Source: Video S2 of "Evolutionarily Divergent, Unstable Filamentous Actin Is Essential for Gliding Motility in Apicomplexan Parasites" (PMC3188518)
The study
The authors compare the parasites' actin with conventional actins, change single residues in Toxoplasma gondii actin (TgACTI), and test how expressing the altered actins affects the parasite's actin and its gliding, the actin-dependent way it moves over surfaces.

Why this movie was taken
It is a control recording. The T. gondii tachyzoites (RH strain) carry, besides their own actin, a second copy of unaltered TgACTI fused to a degradation domain and a c-myc tag ("DD-wild type"). The drug Shield-1 stabilises the fusion protein so that it accumulates; these parasites had Shield-1 for 40 h. They were then put in Ringer's solution on uncoated glass coverslips and filmed by video microscopy. The image is a single greyscale panel; no fluorescent marker is described for it and the optical contrast method is not stated. One frame per second for 60 s, exposures of 50-100 ms. There is no clock or scale bar in the frames shown.

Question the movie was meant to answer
Does a parasite expressing this extra actin move on the glass and, if so, by what path, in what manner and how steadily?

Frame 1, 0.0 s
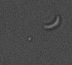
This is a single Toxoplasma tachyzoite, a crescent-shaped cell that moves without cilia or crawling protrusions. From other work, its shape is held by microtubules beneath the pellicle, running back from the apical end. Its motor, myosin A, is anchored to the inner membrane complex just under the plasma membrane. Myosin A pushes short actin filaments rearward, and these are coupled to adhesins such as MIC2, secreted apically and gripping the substrate, so the cell slides forward. TgACTI filaments are short and unstable, and most of the actin is unpolymerised, so gliding probably depends on filaments forming and disassembling at the right time and place.

Here Shield-1 has let an extra, tagged but unaltered TgACTI accumulate. The control asks whether the added dose or the tag itself disturbs gliding, the baseline for judging mutant actins. On glass, tachyzoites typically glide in circles or helices, or twirl upright on the posterior end.

The parasite now lies lengthwise along the glass, its whole body bent into a smooth arc, as expected of an intact cell that could follow a curved path. One frame cannot show whether it is gliding or even attached, and I cannot tell the apical end from the posterior. Actin itself is not visible; only movement will report on it.

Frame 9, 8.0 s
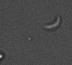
The tachyzoite is not gliding yet: over these 8 s it keeps its place, orientation and crescent shape, with only slight flexing that is no larger than the variation between neighbouring frames. On glass, circular gliding typically runs at around 1-3 µm/s, so an active cell about 7 µm long would have travelled at least one body length. Because it stays put while other bodies pass briefly at the edges of the field, it is probably attached or resting on the coverslip rather than floating free. Those bodies are seen too incompletely to call gliding parasites; they may simply be drifting.

A pause does not show that the extra TgACTI blocks movement, since normal tachyzoites also glide in bouts. In other work, bouts depend on calcium signals that trigger microneme secretion of adhesins and activate the motor. This cell may be waiting for such a signal, or may have adhesion without productive actin-myosin traction; stillness cannot separate these.

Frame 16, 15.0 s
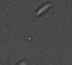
The tachyzoite has begun to glide, so its stillness was a pause rather than a failed motor. It starts between 9 and 10 s and follows its concave side counterclockwise, its long axis turning through about 160° by 14 s. One end leads throughout and is therefore probably apical. Assuming a 7 µm body, the cell holds a fairly steady pace of about 2-2.5 µm/s, and its rear follows the front around the curve. A start from rest, with one end leading along the body's own arc, fits traction rather than transport by flow. Counterclockwise circling is also typical of normal tachyzoites on glass (PMC3906025).

Underneath, myosin A is probably now drawing actin-coupled adhesins rearward, with the crescent shape helping to curve the path. The extra tagged TgACTI therefore does not prevent productive traction in this cell.

At 15 s the body suddenly looks straight but no longer, as expected if the crescent has rolled edge-on. This could begin a helical turn, although flexing or tilting remains possible.

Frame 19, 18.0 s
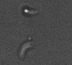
The tachyzoite is corkscrewing forward, which supports the earlier suggestion of a helical turn. The end that led the circling still leads, but after the edge-on view its concave side reappears on the right of its path instead of the left. The cell has therefore rolled about its long axis while advancing about half a body length by 17 s, roughly 2 µm/s. In other work, circling starts with the right side of the crescent on the substrate and helical gliding with the left (PMC11631758), so the roll probably switched its contact face. The twist may follow the spiralling microtubules beneath the pellicle.

By 18 s the leading end is compact and very bright and the body looks shorter, so the front has probably lifted off the glass while the rear stays down. This could be a flip onto the other side or the start of twirling.

A second crescent-shaped tachyzoite enters at about 3 µm/s. Its movement is so far roughly lengthwise, but its body looks broad and soft, as if above the plane of the first cell. It may be gliding or only drifting over the glass.

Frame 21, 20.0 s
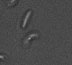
The first tachyzoite is coming out of its flip and settling back along the glass, so the lifted front was part of a roll and not the start of upright twirling. At 19 s its front is still compact and bright, but the concave side has switched back to the left of its path. By 20 s the front has swung a further 50° or so counterclockwise around the slower-moving rear, and the body is long, narrow and almost straight, as expected of a crescent seen edge-on. In other work, each helical cycle includes such an apical lift and flip (PMC3906025). Here the rear adhesions probably held while motor traction and the stiff, twisted cortex brought the front down, though elastic recoil could contribute.

The second tachyzoite is probably drifting above the glass rather than gliding. From 18 to 20 s it keeps nearly the same heading at 2-3 µm/s (assuming a 7 µm body), while its long axis turns and then lies about 25° off that heading. It also passes over the stuck particle, which shows through its soft outline as a bright point. Its movement therefore says little about its motor.

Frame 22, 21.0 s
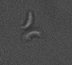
The first tachyzoite completes its roll almost in place. Its two ends shift by less than about 1 µm (assuming a 7 µm body), while the middle swings sideways and the narrow, straight outline becomes a full crescent again, its concave side back on the right of the path. A rigid crescent rotating from edge-on to broadside explains this better than gliding or simple bending, because end-to-end length barely changes. The cell made the same change at 15-16 s, so this may be a repeating step of helical gliding. The twist may come from motor force directed obliquely along the pellicle, or the curved cell may simply be tipping passively onto its side as its grip redistributes.

The second tachyzoite shifts about 2 µm along the same heading as before, yet its long axis turns by more than 20° and now lies well across that heading. A glider would follow its own axis, so this supports drift. It nears the first cell, but a gap remains, so contact does not explain the roll.

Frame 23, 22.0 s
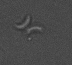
The first tachyzoite glides along its own curve now that its roll is complete. Its leading end advances nearly 2.5 µm and its rear follows by nearly 2 µm (assuming a 7 µm body), while the long axis turns about 25° clockwise toward the concave side. Rear following front fits myosin A traction directed along the body. Sustained circling on glass is counterclockwise in other work, whereas helical gliding uses a clockwise arc (PMC3906025), so this is probably the gliding phase of a new helical turn. The cell made a similar move at 16-17 s, before its first lift.

The second tachyzoite shifts about 2 µm mainly sideways toward its convex side, with little turning or change of shape and on the same heading as before. Traction along its length would not produce that, so drift above the glass or on very weak adhesions is more likely. The two cells move in different directions, as expected if one grips the glass and the other does not. They come close without clear contact. The stuck particle, seen before the second cell passed over it, reappears in the same place, so it was neither shed nor dragged.

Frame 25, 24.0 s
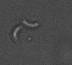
The first tachyzoite lifts and flips again, continuing helical gliding. At 23 s its leading end is compact and very bright and the body looks short, as if the front has risen while the rear stays near the glass, just as at 18 s. A second later the front has swung about 55° counterclockwise, the rear has followed by about 2 µm (assuming a 7 µm body), and the concave side is on the left of its path instead of the right. The sequence of arc, lift and swing repeats the previous turn, so directional motor traction along a twisted cortex explains it better than chance tipping.

The second tachyzoite's concave side also reverses, while its centre moves little. It has probably rolled over. It appears to meet the rear of the first cell at 23 s, so a push or brief sticking could have turned it, as could tumbling of a loosely held crescent. Swapped identities remain formally possible, but would require the drifting cell to jump at about 7 µm/s and then adopt the first cell's cycle at the right phase.

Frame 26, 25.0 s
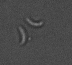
The first tachyzoite completes the flip by rolling, as it did at 20-21 s. Its concave side returns to the right of its path and its middle swings across by about 4 µm (assuming a 7 µm body), while its ends shift far less, the rear by only a fraction of a micrometre. A stiff crescent turning about its long axis fits this better than bending or gliding. Its front was faint at 24 s, so that end may still have been off the glass and settled during the roll. The gap to the second cell widens, so a push is not needed. Because the same order of arc, lift, swing and roll has now recurred about 4 s after the last roll, oblique motor traction is more likely than passive tipping.

The second tachyzoite moves away by about 1.7 µm, partly along its length and partly toward its concave side, with its axis barely turning. This one step could be weak gliding, but it does not follow the cell's curve. A loosely held cell carried along near the glass would move in the same way.

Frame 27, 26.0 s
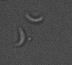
The second tachyzoite is slipping sideways rather than gliding. Its whole body shifts nearly 2 µm toward its concave side (assuming a 7 µm body), both ends moving by similar amounts, with almost no advance along its axis and little turning. Traction directed from front to rear would not do this. Passive drift on loosened adhesions is the better explanation, and the shift continues the general course it held before it met the first cell. The stationary particle excludes stage movement but not gentle flow acting on a poorly attached cell.

The first tachyzoite begins the next clockwise arc. Its concave side stays on the right and its tapered front, the same end that has led since the circling, swings about 2 µm toward it, making the crescent look fuller. The rear stays within about 0.5 µm, so the body has not yet followed. The front probably has fresh grip after the roll while the rear adhesions still hold, though flexing of the cortex against a fixed rear could look the same.

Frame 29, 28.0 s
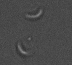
The first tachyzoite continues its helical cycle. From 26 to 27 s its front leads along its own curve, the rear follows by about 3 µm (assuming a 7 µm body), and its axis turns about 30° clockwise. The held rear has therefore let go and the arc is true gliding.

By 28 s the front has swung about 80° counterclockwise while the rear advances about 3 µm, and the concave side switches from right to left of its path. This repeats the earlier flips at 18-20 and 23-24 s, so a motor-driven roll guided by the twisted cortex is more likely than passive tipping. The front covers over 6 µm in one second, too fast for ordinary gliding; it probably swung free of the glass, perhaps aided by elastic recoil. A separate bright, lifted front is not caught this time, as expected if the lift falls between frames.

The second tachyzoite turns about 25-30° counterclockwise while its centre shifts less than 2 µm in two seconds, again mostly sideways. This looks like a loosely held crescent rocking as it drifts, rather than circling.

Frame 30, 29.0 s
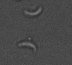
The first tachyzoite rolls again, on schedule 4 s after the roll at 25 s. Its concave side switches back from the left to the right of its path and its middle swings across by about 3 µm (assuming a 7 µm body). The tapered front moves only about 2-3 µm, turning the axis roughly 30° counterclockwise, and the rear stays within about 1 µm. Circling half a turn along its own curve could also reverse the crescent, but would need an unusually fast 6-7 µm/s. As in the earlier rolls, the rear goes almost nowhere, so advance and rolling fall in separate phases: the cell travels during the arc and swing, then turns over in place. The front may have been settling back onto the glass, with oblique traction, recoil of the stiff cortex, or both completing the turn.

The second tachyzoite slips about 1 µm toward its concave side without rolling. Its axis hardly changes, so this is again not circling. Weak adhesion probably lets it drift sideways.

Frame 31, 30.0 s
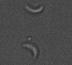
The first tachyzoite turns its last roll into forward gliding. Its tapered front advances about 2.5 µm (assuming a 7 µm body) and its rear follows by nearly 2 µm. Its axis turns nearly 30° clockwise toward the concave side, which stays on the right of its path. It made the same short arc after the rolls at 21 and 25 s, each time just before flipping. The roll at 29 s therefore reset the crescent for another arc, which makes it look more like part of the helical cycle than a passive settling. Probably myosin A has regained traction along the body now that the front is gripping again. The rear's lag hints at some slip or flexing.

The second tachyzoite, in contrast, slips sideways again toward its concave side. One end shifts about 2 µm and the other only about 0.5 µm, turning the axis slightly clockwise, opposite to counterclockwise circling and to its last clear turn. Such back-and-forth rocking during a steady sideways shift fits a cell drifting on weak adhesions better than one pulled by its motor.

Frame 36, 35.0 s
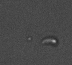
The first tachyzoite is gliding in a regular helical cycle of about 4 s. The front lifts at 31 s, compact and very bright, then swings counterclockwise at 32 s, bringing the concave side to the left of its path. At 33 s the body rolls, with the rear almost fixed and the concave side back on the right. A clockwise arc follows at 34 s, and the front lifts again at 35 s. The same order has run since the roll at 16 s, with rolls at 21, 25, 29 and 33 s. It matches helical gliding in other work: a clockwise arc, lifting of the apical end and a flip back to start again (PMC3906025). From the roll at 29 s to that at 33 s the rear advances about one body length, nearly 2 µm/s (assuming 7 µm).

This constant order and handedness favour motor traction steered by a twisted cortex over chance tipping, though recoil may speed the swing. Extra TgACTI thus permits sustained gliding here.

The second tachyzoite slips sideways out of view without rolling, more like drift on weak adhesions than gliding.

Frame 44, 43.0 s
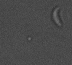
The first tachyzoite goes through the same helical cycle twice more, so its gliding is sustained, but its timing is not fixed: both cycles take about 5 s instead of 4. In the first, the front lifts at 35 s and swings counterclockwise by 36 s, bringing the concave side to the left, but the body is still nearly edge-on at 37 s and finishes its roll only at 38 s. The rear moves less than about 1 µm from 36 to 39 s (assuming a 7 µm body). In the second, the wait falls after the roll, from 38 to 39 s. The delayed clockwise arc then carries the rear nearly 4 µm by 40 s, and the front lifts clearly at 41 s. By 42 s the body has turned about 90° counterclockwise and is edge-on, and by 43 s it has rolled broadside, its rear almost fixed.

Each of these slower cycles still advances roughly one body length. The pitch is therefore probably set by the stiff, twisted cortex, while its pace depends on motor traction and adhesion turnover. The pause may reflect slow release of rear adhesions or a brief shortage of engaged actin filaments; neither is visible.

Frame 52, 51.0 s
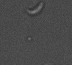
The first tachyzoite glides through two more helical cycles and regains its 4 s rhythm, so the earlier stall was temporary. Rolls finish at 43, 47 and 51 s, each with the concave side back on the right of the path. A clockwise arc follows at 44 and 48 s. The front then lifts, compact and very bright, at 45 s and again at 49 s, although the cell is then partly out of view. At 46 and 50 s the front has swung counterclockwise and the concave side lies on the left. In the 50-51 s roll both ends stay within about 0.5 µm (assuming a 7 µm body) while the middle swings across, the clearest sign of a stiff crescent turning about its long axis.

The rear advances nearly one body length per cycle, about 1.7 µm/s. The cell's axis ends about 70° and then 40° further counterclockwise, so the helical track bends left. A twisted cortex probably fixes the roll's handedness and pitch, while varying grip during the swing sets heading. Extra TgACTI still permits repeated, coordinated traction here.

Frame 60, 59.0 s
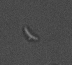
The tachyzoite keeps gliding helically to the end of the recording, so the motor sustains traction despite the extra TgACTI. A clockwise arc at 52 s leads to a lifted, very bright front at 53 s and an edge-on body by 54 s, turned about 100° counterclockwise. It then rolls broadside by 55 s, with both ends nearly fixed. From 55 to 56 s the rear barely advances (under about 1 µm, assuming 7 µm length). By 58 s the front has lifted, and by 59 s it has swung about 90° counterclockwise, putting the concave side on the left. The next roll has not happened by 59 s, so this cycle runs longer than 4 s.

The slowdown falls just after rolling, as at 38-39 s. That step may be one that delays the cycle, possibly because newly placed adhesins must engage actin on a fresh contact face before the arc begins. It is not the only one, since the rolls at 21 and 38 s were late because the lift or the roll itself lasted longer. The rear still covers a body length in about 4 s, so delay costs little overall progress.

The small side projection at 59 s is the stationary particle, which the body now overlaps or touches, not a cell protrusion. The particle holds its place, so the passing cell does not visibly drag it.

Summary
The Toxoplasma tachyzoite glides without changing its basic crescent shape. From other work, myosin A beneath the plasma membrane draws actin-coupled adhesins rearward while they grip the substrate. This cell stays still until about 9 s, then circles counterclockwise until 14 s at about 2-2.5 µm/s (assuming 7 µm length). At 15-16 s it rolls, its concave side moving from the left to the right of its path, and from then on it glides helically to the end.

Each helical turn repeats one sequence: clockwise arc, front lift (not caught in every turn), counterclockwise swing, then a roll almost in place. Rolls finish at about 16, 21, 25, 29, 33, 38, 43, 47, 51 and 55 s. Each cycle carries the rear about one body length, at 1.4-1.9 µm/s. The order matches helical gliding in other work (PMC3906025). The twisted cortex probably guides the roll while adhesion turnover paces it.

Between 16 and 34 s a second tachyzoite crosses the field. It passes over the stuck particle, keeps its heading while its body axis turns, rolls once as it meets the first cell (23-24 s), then shifts mostly sideways out of view. It is probably drifting, not gliding. The first cell's unbroken cycle makes identities at the crossing fairly secure. The particle is present from 0 s, so it is debris.

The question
Yes, this parasite moves on glass. It first moves in a brief counterclockwise circle (9-14 s), then along a helical path with flips (16-59 s). Its progress is sustained but stepwise: cycles take 4 s, sometimes 5 s, with slowdowns at 36-39 and 55-56 s. It is motionless for the first 9 s.

The movie answers the question clearly for this cell. It only partly answers it for the control population, because the second cell is probably not gliding and there is no untreated or parental comparison. A companion recording of the same strain (Video S1) shows a cell circling counterclockwise, itself with pauses. Actin level and filaments are not visible, so extra TgACTI is shown to permit gliding here, not to leave its speed or frequency unchanged.

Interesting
1. The cell advances about 7 µm per cycle whether the cycle takes 4 or 5 s, and its rear usually ends within about 1 µm of where its front lay at the previous roll. Cell shape may set the stride while adhesion and actin turnover set the pace. The measurement is fairly sure, the cause is a guess. In a companion recording of a parasite with altered actin (DD-G200S/K270M, Video S6), the cell rests for nearly 30 s after a roll, and its front stays raised for several seconds, so these steps may be sensitive to actin. High-speed interference reflection imaging of contacts, with altered adhesin release, would test it.

2. The helical track bends left at every cycle, by 20-75°, about 420° in nine cycles, so at 59 s the cell lies only about half a body length from its 25 s position. Each clockwise arc is more than undone by the counterclockwise swing. The asymmetry behind counterclockwise circling may also steer helical gliding. The bend is clear but comes from one cell. Tracking many cells, including ones with disrupted subpellicular microtubules, would test it.

3. The front swings over 6 µm in one second (27-28 s), and the 50-51 s roll leaves both ends nearly fixed. The cortex may store and release elastic energy. The motion is clear at one frame per second, the mechanism is not. Faster imaging with traction force measurement and graded myosin A inhibition could separate recoil from direct motor drive.

